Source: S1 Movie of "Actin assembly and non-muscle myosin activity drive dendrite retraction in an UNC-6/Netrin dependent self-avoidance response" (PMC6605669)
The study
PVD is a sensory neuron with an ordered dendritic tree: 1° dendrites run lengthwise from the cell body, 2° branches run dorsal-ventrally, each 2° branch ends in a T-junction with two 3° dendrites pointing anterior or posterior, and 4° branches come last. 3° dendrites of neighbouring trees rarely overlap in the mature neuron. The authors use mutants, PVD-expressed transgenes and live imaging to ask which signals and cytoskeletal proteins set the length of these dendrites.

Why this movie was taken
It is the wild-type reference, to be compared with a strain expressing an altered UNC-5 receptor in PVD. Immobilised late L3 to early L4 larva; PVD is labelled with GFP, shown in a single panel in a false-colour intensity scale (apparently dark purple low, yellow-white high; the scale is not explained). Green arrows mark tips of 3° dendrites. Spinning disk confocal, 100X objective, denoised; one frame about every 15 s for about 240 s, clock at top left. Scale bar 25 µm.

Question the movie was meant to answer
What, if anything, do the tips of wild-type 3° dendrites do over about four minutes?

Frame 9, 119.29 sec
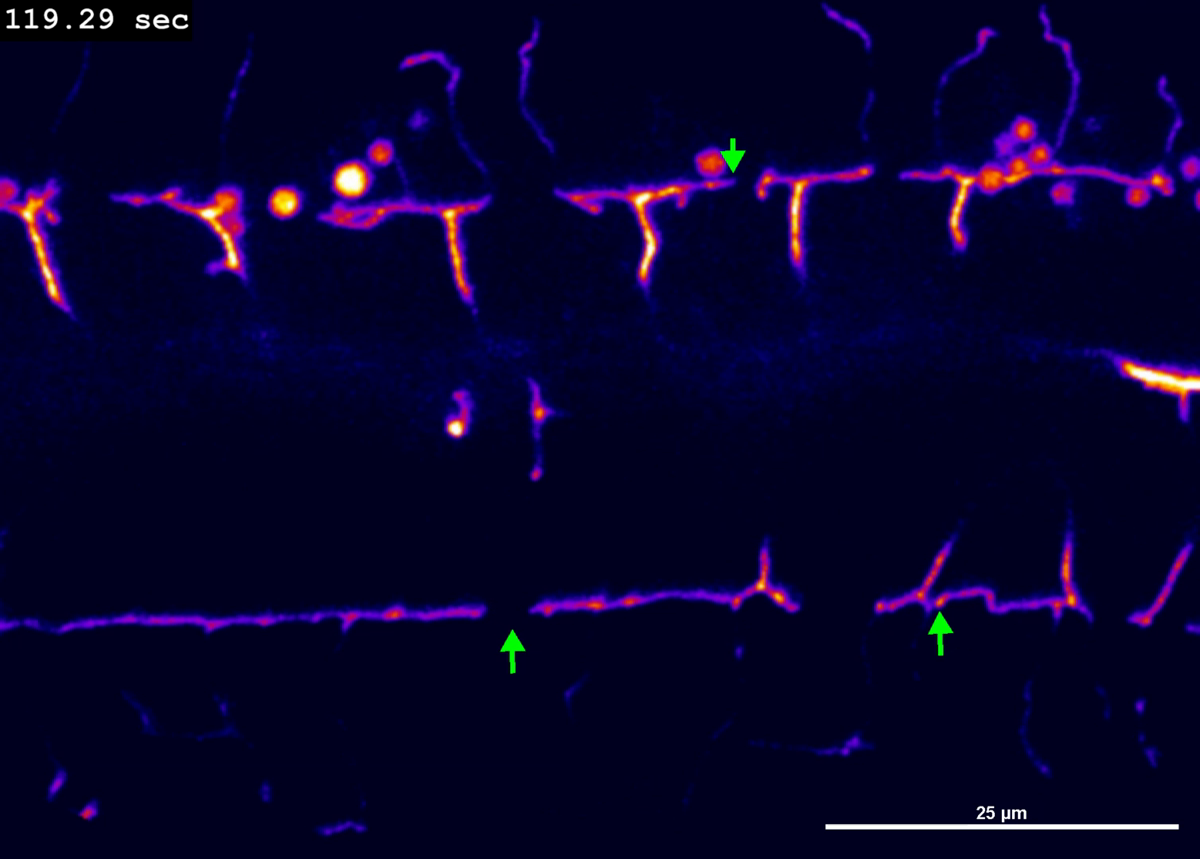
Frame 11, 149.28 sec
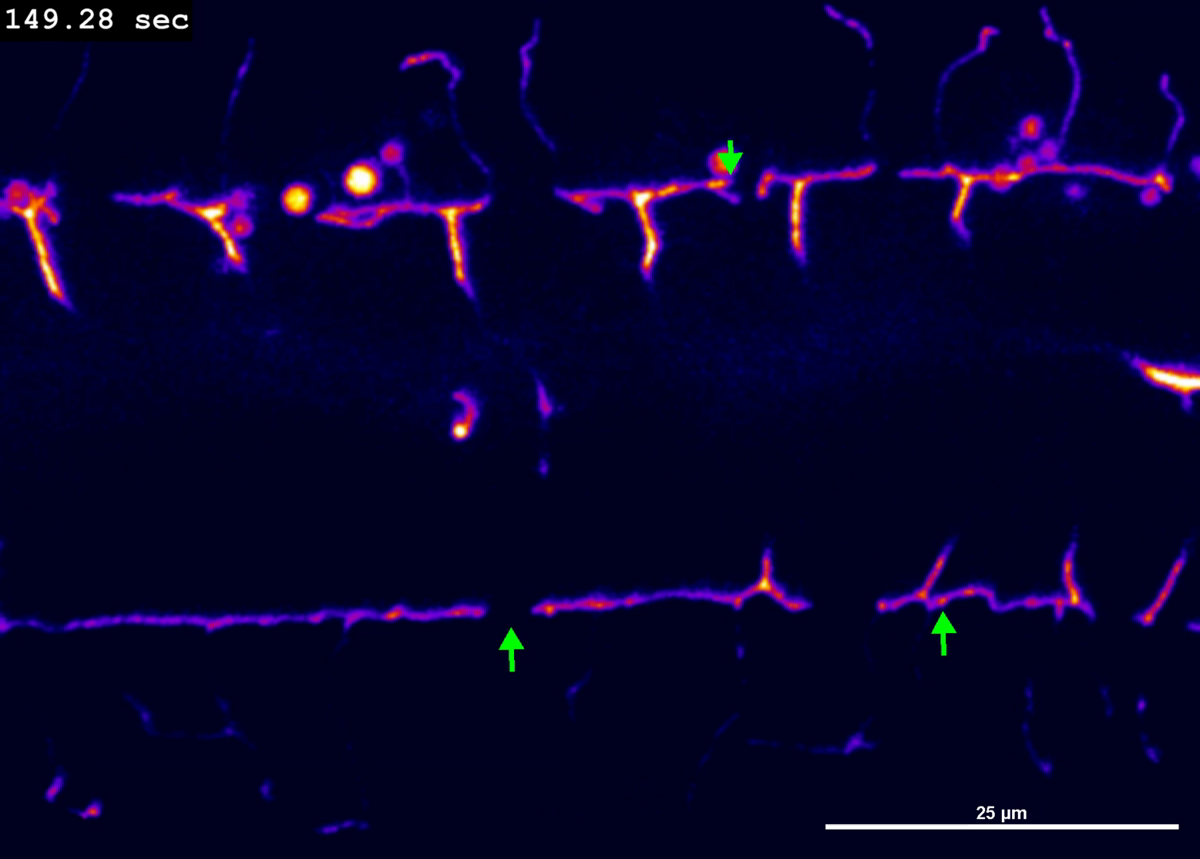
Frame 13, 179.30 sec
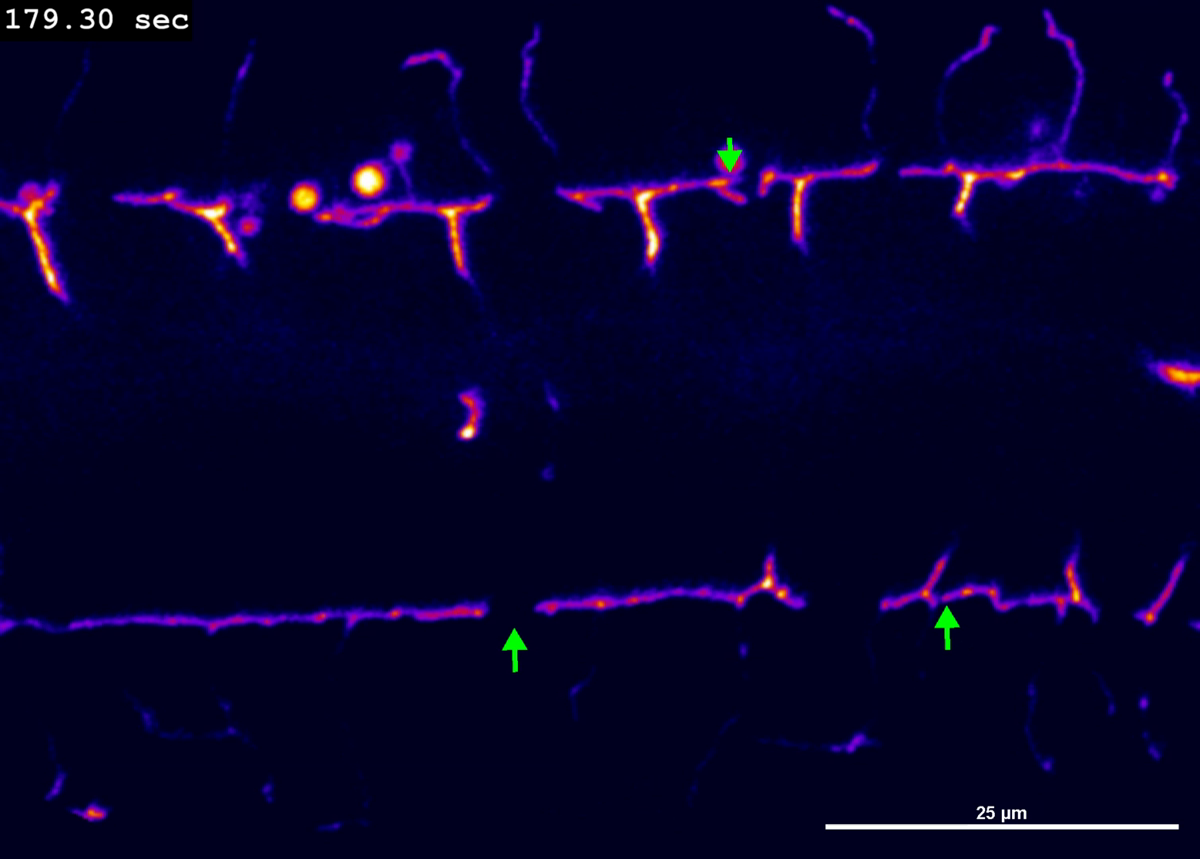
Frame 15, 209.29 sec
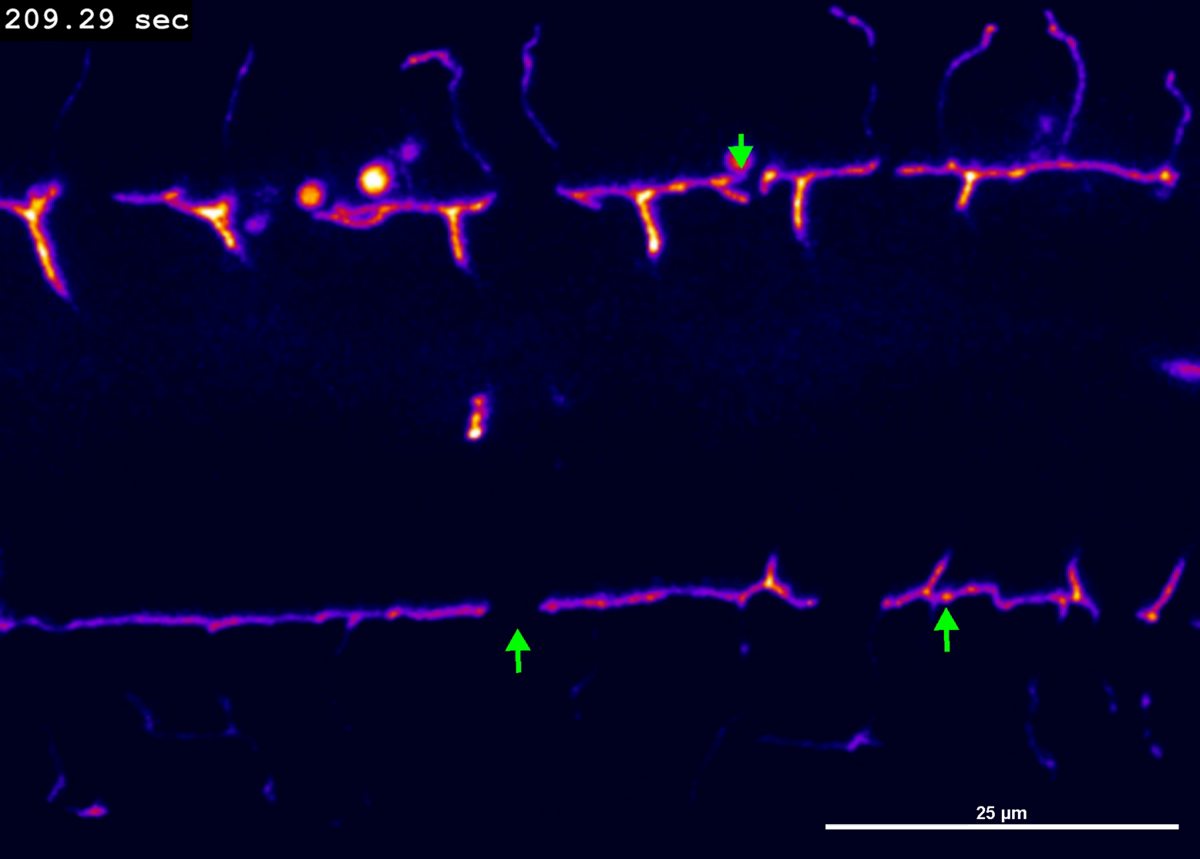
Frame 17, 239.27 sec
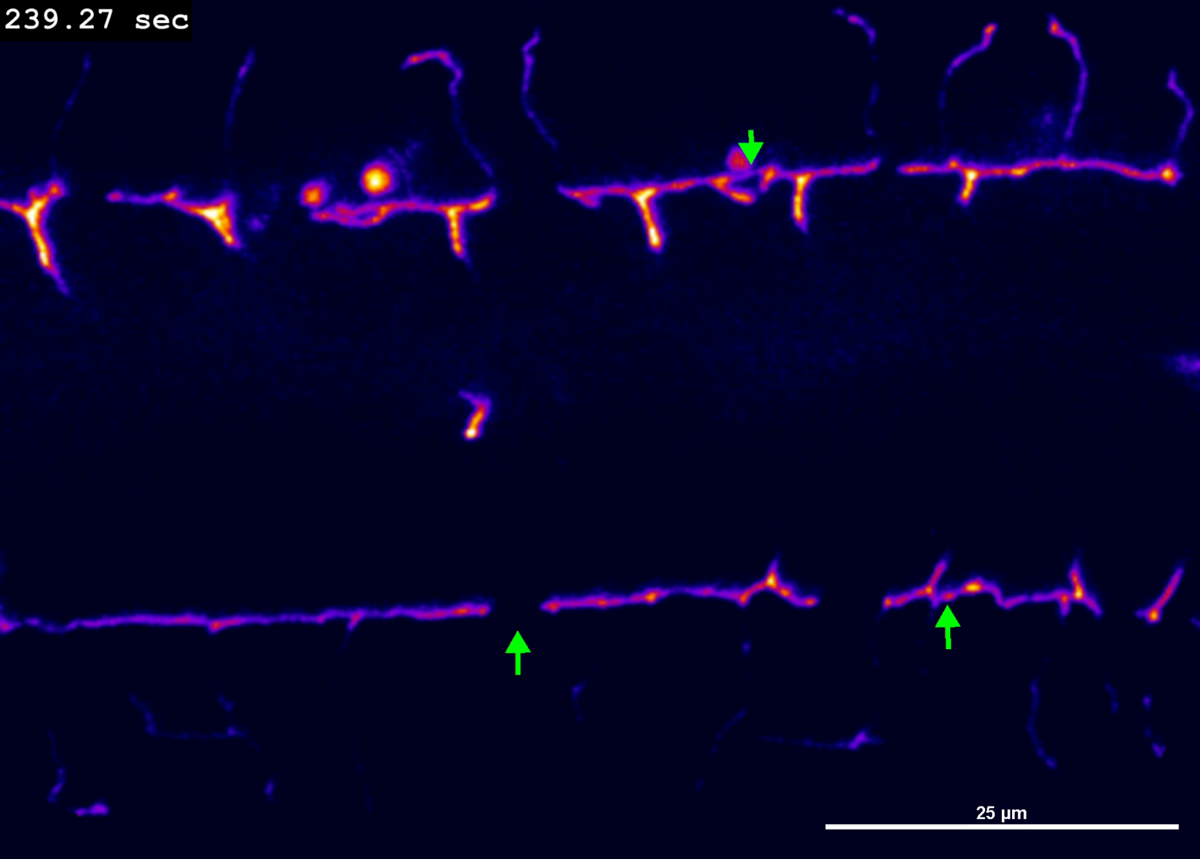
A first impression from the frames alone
Dendrites of one forked 2° branch stay apparently joined for two minutes without recoil. The frames show the hooked tip reaching its sister's base by 119 s. The link thins by 179 s, then brightens again by 209 s and persists. The contact closes a loop within one 2° branch and joins a tip to a base, not a tip to a tip. Inference: repulsion may need two active tips, or may be weak between arms of the same 2° branch. The dip and refill could be a failed release. Established work describes contact-induced withdrawal, so a lasting junction in wild type deserves a check, although crossing at different depths would look the same.

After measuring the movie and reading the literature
Two-minute branch contact is within normal duration
In one case, a growing nerve branch in a normal worm reaches a neighbouring branch and stays there for the last two minutes of the movie, but the four example traces in the same paper show normal contacts lasting about four minutes or more, so this one was not watched long enough to be unusual.

PVD 3° dendrites grow, touch and withdraw. The first reader saw a hooked 3° dendrite reach its sister arm inside a forked 2° branch and stay, and proposed weak repulsion between arms of one branch.

What cannot be tested here comes first: the movie stops with the contact intact, no depth or membrane data exist, and there is one event in one animal.

The observation is real. The tip starts 3.1-3.3 µm from the sister's Y-junction, advances from frame 6, and settles about 1.1 µm from it, against a short spur. In 9 of 9 frames from 119 to 239 s the link stays above background and the tip holds within 0.28 µm relative to its own base. The link dims at 179 s and brightens by 209 s, but its ratio to the tip is then 0.39, no lower than in neighbouring frames. Bright beads move along the branch, so most of the dip is probably moving brightness. Another tip in this movie extends and draws back, its gap going from 1.4 to 3.6 µm, so withdrawal would have been visible.

Two details weaken the reading. The spur may be the sister's own short tip, so 'tip to base' is not established. Focus drifts, and a gap below roughly 0.3 µm would look joined (inference).

The main weakness is time. In the source paper's S5 Fig, 4 of 4 wild-type example traces shade contacts of about 4-5.5 minutes, one unresolved at the end; the one S4A example is also minutes long. A later study gives 10-20 minutes for controls. Limits: the S5 traces are selected and coarsely sampled, panel B barely reopens, and the later study also writes 'instantaneously'. In S4 Movie one pair seems joined for 4-5 minutes, but only in mCherry. In S2 Movie the measured gap never closes, 49 of 49 frames.

The paper probably plots this tip. 'Dendrite 3' in Fig 1E rises until 120 s, plateaus, dips at 180 s and recovers. My track matches at r = 0.98 overall, but the post-contact part alone does not reach significance (r = 0.54, p = 0.14), amplitudes differ and the curve was read by eye. The text I read does not mention the contact.

I conclude that this is most likely an ordinary contact phase truncated by a short movie (about 80%). Weaker repulsion within one 2° tree is not excluded but has no support (about 4%). Following many contacts for 30-60 minutes, within and between trees, would decide.

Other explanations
1. Apposition in projection only, at different depths; about 14%. For: focus drifts, and a gap under roughly 0.3 µm cannot be resolved (inference; my FWHM measurement failed). Against: both processes are sharp together, the tip stops at the spur and does not cross it, and 3° dendrites lie in a thin sheet (established knowledge). Untested: no z-stack.
2. Weak repulsion within one 2° tree, or a need for two active tips; about 4%. For: no recoil in 120 s in 1 event. Against: shorter than 4 of 4 ordinary example contacts in S5, and the target may itself be a short 3° tip. Untested: no comparison of geometries.
3. Auto-fusion or a stable loop; about 2%. For: a continuous link in 9 of 9 frames. Against: the link is always dimmer than the tip (ratio 0.31-0.52), and one colour cannot show transfer.
Separate question, the dip as a failed release: about 15%. For: Fig 1E dendrite 3, if it is this tip, dips about 0.4 at 180 s and recovers, and its post-contact values track my link intensity (r = 0.87, n = 9). Against: my own tip retreat is only 0.1-0.2 µm and bright beads move along the branch.

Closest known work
Nearest: PMC6605669 (source, opened): same neuron and stage; 4 of 4 wild-type example traces in S5 Fig last about 4-5.5 min. Differs: left and right tips of adjacent 3° dendrites, other markers. What is left as new: only the geometry, one event.
PMC11613958 (KNL-1, opened at passages): control 3° dendrites of neighbouring menorahs retract within 10-20 min of contact, though it also says 'instantaneously'; longer contact on KNL-1 loss. Differs: between menorahs.
PMC11333003 (kpc-1 3'UTR, opened at passages): wild-type 2° and 3° siblings contact then retract; persistent contact in kpc-1 mutants. Differs: no seconds-scale timing in the passages read.
PMC4169376 (KPC-1, opened at passages): self-avoidance defects, depth checked by colour-coded focal planes. Differs: mutant overlap.
PMC8290545 (opened at passages): swellings along shafts and tips of growing PVD branches, perhaps like the beads here. Differs: not contact.

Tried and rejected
Simple column-threshold tip finding jumped to the hook shoulder in some frames and was replaced by a search limited to the link zone. First gap boxes in checks were misplaced and are not used. Path profiles in a check picked the second minimum in frames 15-16; not used. A FWHM estimate failed, so the resolution limit of about 0.3 µm is inferred. The first S2 gap measurement caught the drawn box and was redone correctly. Focus drift alone was rejected as the cause of the approach: the tip advances against both bases in an in-focus region, and a side protrusion on the hook appears and disappears.

